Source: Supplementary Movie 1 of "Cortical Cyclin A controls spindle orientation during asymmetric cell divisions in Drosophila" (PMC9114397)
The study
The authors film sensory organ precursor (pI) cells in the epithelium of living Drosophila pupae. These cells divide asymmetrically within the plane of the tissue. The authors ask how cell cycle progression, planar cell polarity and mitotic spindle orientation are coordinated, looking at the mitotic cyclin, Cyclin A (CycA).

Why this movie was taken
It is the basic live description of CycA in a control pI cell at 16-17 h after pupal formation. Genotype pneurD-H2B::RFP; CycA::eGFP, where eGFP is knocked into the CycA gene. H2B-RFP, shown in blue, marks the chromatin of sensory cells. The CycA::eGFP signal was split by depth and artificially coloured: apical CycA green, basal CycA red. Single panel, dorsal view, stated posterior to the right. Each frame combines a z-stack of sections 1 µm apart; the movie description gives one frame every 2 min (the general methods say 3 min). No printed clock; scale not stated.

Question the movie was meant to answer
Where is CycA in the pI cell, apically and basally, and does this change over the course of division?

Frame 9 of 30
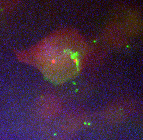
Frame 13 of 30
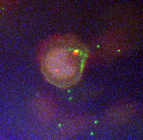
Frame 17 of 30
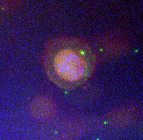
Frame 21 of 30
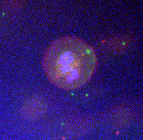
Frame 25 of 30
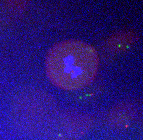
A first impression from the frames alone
The final division axis points to one corner of the early crescent, perhaps a cell vertex. Seen: the thickest CycA lies at one end of the crescent, which in frames 10-11 is Y-shaped with a short spur pointing outward between neighbours. The late apical patch and the posterior chromatid set lie toward this corner, not the middle of the posterior arc. Known: Mud at tricellular junctions orients divisions in notum epithelial cells. Inference: the clump may sit at a vertex, and this local cue could explain the axis being about 55 degrees off anterior-posterior.

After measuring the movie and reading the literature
No sign that one corner steers cell division
A bright corner of Cyclin A does lie on the side of this one cell where a daughter goes, but a centrosome sits in or beside it, it predicts the division angle loosely, and in two other filmed cells the brightest Cyclin A predicts no better than the middle of the crescent.

The claim needs three tests. That the clump sits at a vertex, and that Mud acts there, cannot be tested: no movie carries CycA with a junction marker or with Mud. That the thickest Cyclin A predicts division better than the crescent's middle could be tested, and held in 1 of 3 cells, the one that prompted the idea.

What is seen. A sensory precursor gathers Cyclin A on its posterior apical edge before dividing. In frames 9-11 two fairly straight arms meet at a saturated clump with a short spur. The clump is at the bend, not an end. The chromatids separate at 53-55 degrees above image-right. In frames 6-12 the thickest point misses this axis by 24 degrees about the apical centre and the middle by 32; the thickest point is nearer in 7 of 7 frames (5 of 7 about the whole-cell centre). This agrees with the reader, but the miss is large and changes with the chosen centre.

Elsewhere it fails. In the Movie 7 control the thickest point misses by 46-50 degrees and the middle by 28-36 (0 of 4 frames). In Movie 4 they tie, 8-11 against 7-10 degrees (2 of 6). The middle itself fits well only in Movie 4.

A simpler object confounds the cell. Fig. 1d, which shows it, stars a centrosome beside the clump, and in frames 13-16 the brightest green coincides with it. The line between centrosomes is at 33, 9 and 28 degrees in frames 1, 8 and 12, then 44-45 from frame 13. The late patch is 8-16 degrees from the axis and is separate from the pole by frame 21, which the centrosome does not explain.

The oddity to be explained is doubtful too. Fig. 1d is turned about 33 degrees and labelled anterior at the bottom, making the division nearly parallel to the body axis; the movie caption says posterior right. I cannot settle which holds. If 54 degrees is right, it lies at the upper end of the control spread.

The paper reports dots, crescent and centrosomes and argues that this cue supersedes tricellular junctions. The later Meru paper places Cyclin A and Mud at the same cortex. One fixed cell, Fig. 2a, does show a bright Cyclin A, Frizzled and Dishevelled spot at or near a corner, though the main enrichment runs along a side.

Conclusion: a real corner in one cell, on the expected side; no support for steering. Gathering at a vertex remains open and untested.

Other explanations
1. Corner as geometry: CycA follows two apical borders and is brighter where they meet; no steering role. About 65%, compatible with the best explanation. For: straight arms, pointed outline in frames 12-14; angular pI outline in Fig. 2a. Against: no junction marker in this movie.
2. Vertex-local CycA/Mud cue sets the axis (first reader): about 4%. For: 7 of 7 frames in this cell, late patch 8-16 deg off. Against: 0 of 2 other cells; early miss of 24-39 deg; control Mud in Movie 10 is a broad weak posterior arc in one cell; in Fig. 2a the main CycA enrichment runs along a side. Untested: vertex, Mud, cause.
3. Crescent middle sets the axis: published general model. Mean error about 32-45 deg here, 28-36 deg in Movie 7, 7-10 deg in Movie 4: only 1 of 3 cells fits well, so these movies do not demonstrate it either.
4. Display artefact alone: saturation inflates the clump, but the shape persists for several frames. Unlikely (about 5%).

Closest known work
Nearest: PMC9114397 (opened; source). Same cell, dots, crescent, centrosomes, and a posterior landmark said to override tricellular junctions. Not there: a test of corner position. 
PMC12084343 (opened in passages; Meru 2025): Meru recruits Mud and CycA at the posterior cortex; states that Mud is at cortex, centrosomes and tricellular junctions in SOPs and epithelial cells; Meru puncta at the late-G2 crescent. Differs: no corner-versus-middle prediction in passages read. 
PMC2637423 (opened in passages; Vang/Fz 2009): centrosomes and the cortical Pon domain in SOP division; no CycA. 
PMC6381790 (abstract only; Xenopus): division best predicted by shape defined by all tricellular junctions. 
PMC5450930 (Bosveld 2016): could not be opened; known by citation. 
Left as new: only the unmeasured possibility that CycA gathers at a pI vertex.

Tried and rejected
First-pass arcs let stray puncta into some frames; repeated with small objects removed and three centres, though Movie 7 frame 5 still has one outlying midpoint. Whole-cell centroid is a poor reference before rounding, as the basal body is offset; reported anyway. Spur detector: window contained the clump, not used. Movie 6: sampled frames are one grey channel, CycA gone at metaphase, no chromatids. Movie 10: no CycA. Movie 8: Fz. Frame matching to Fig. 1d is by eye.

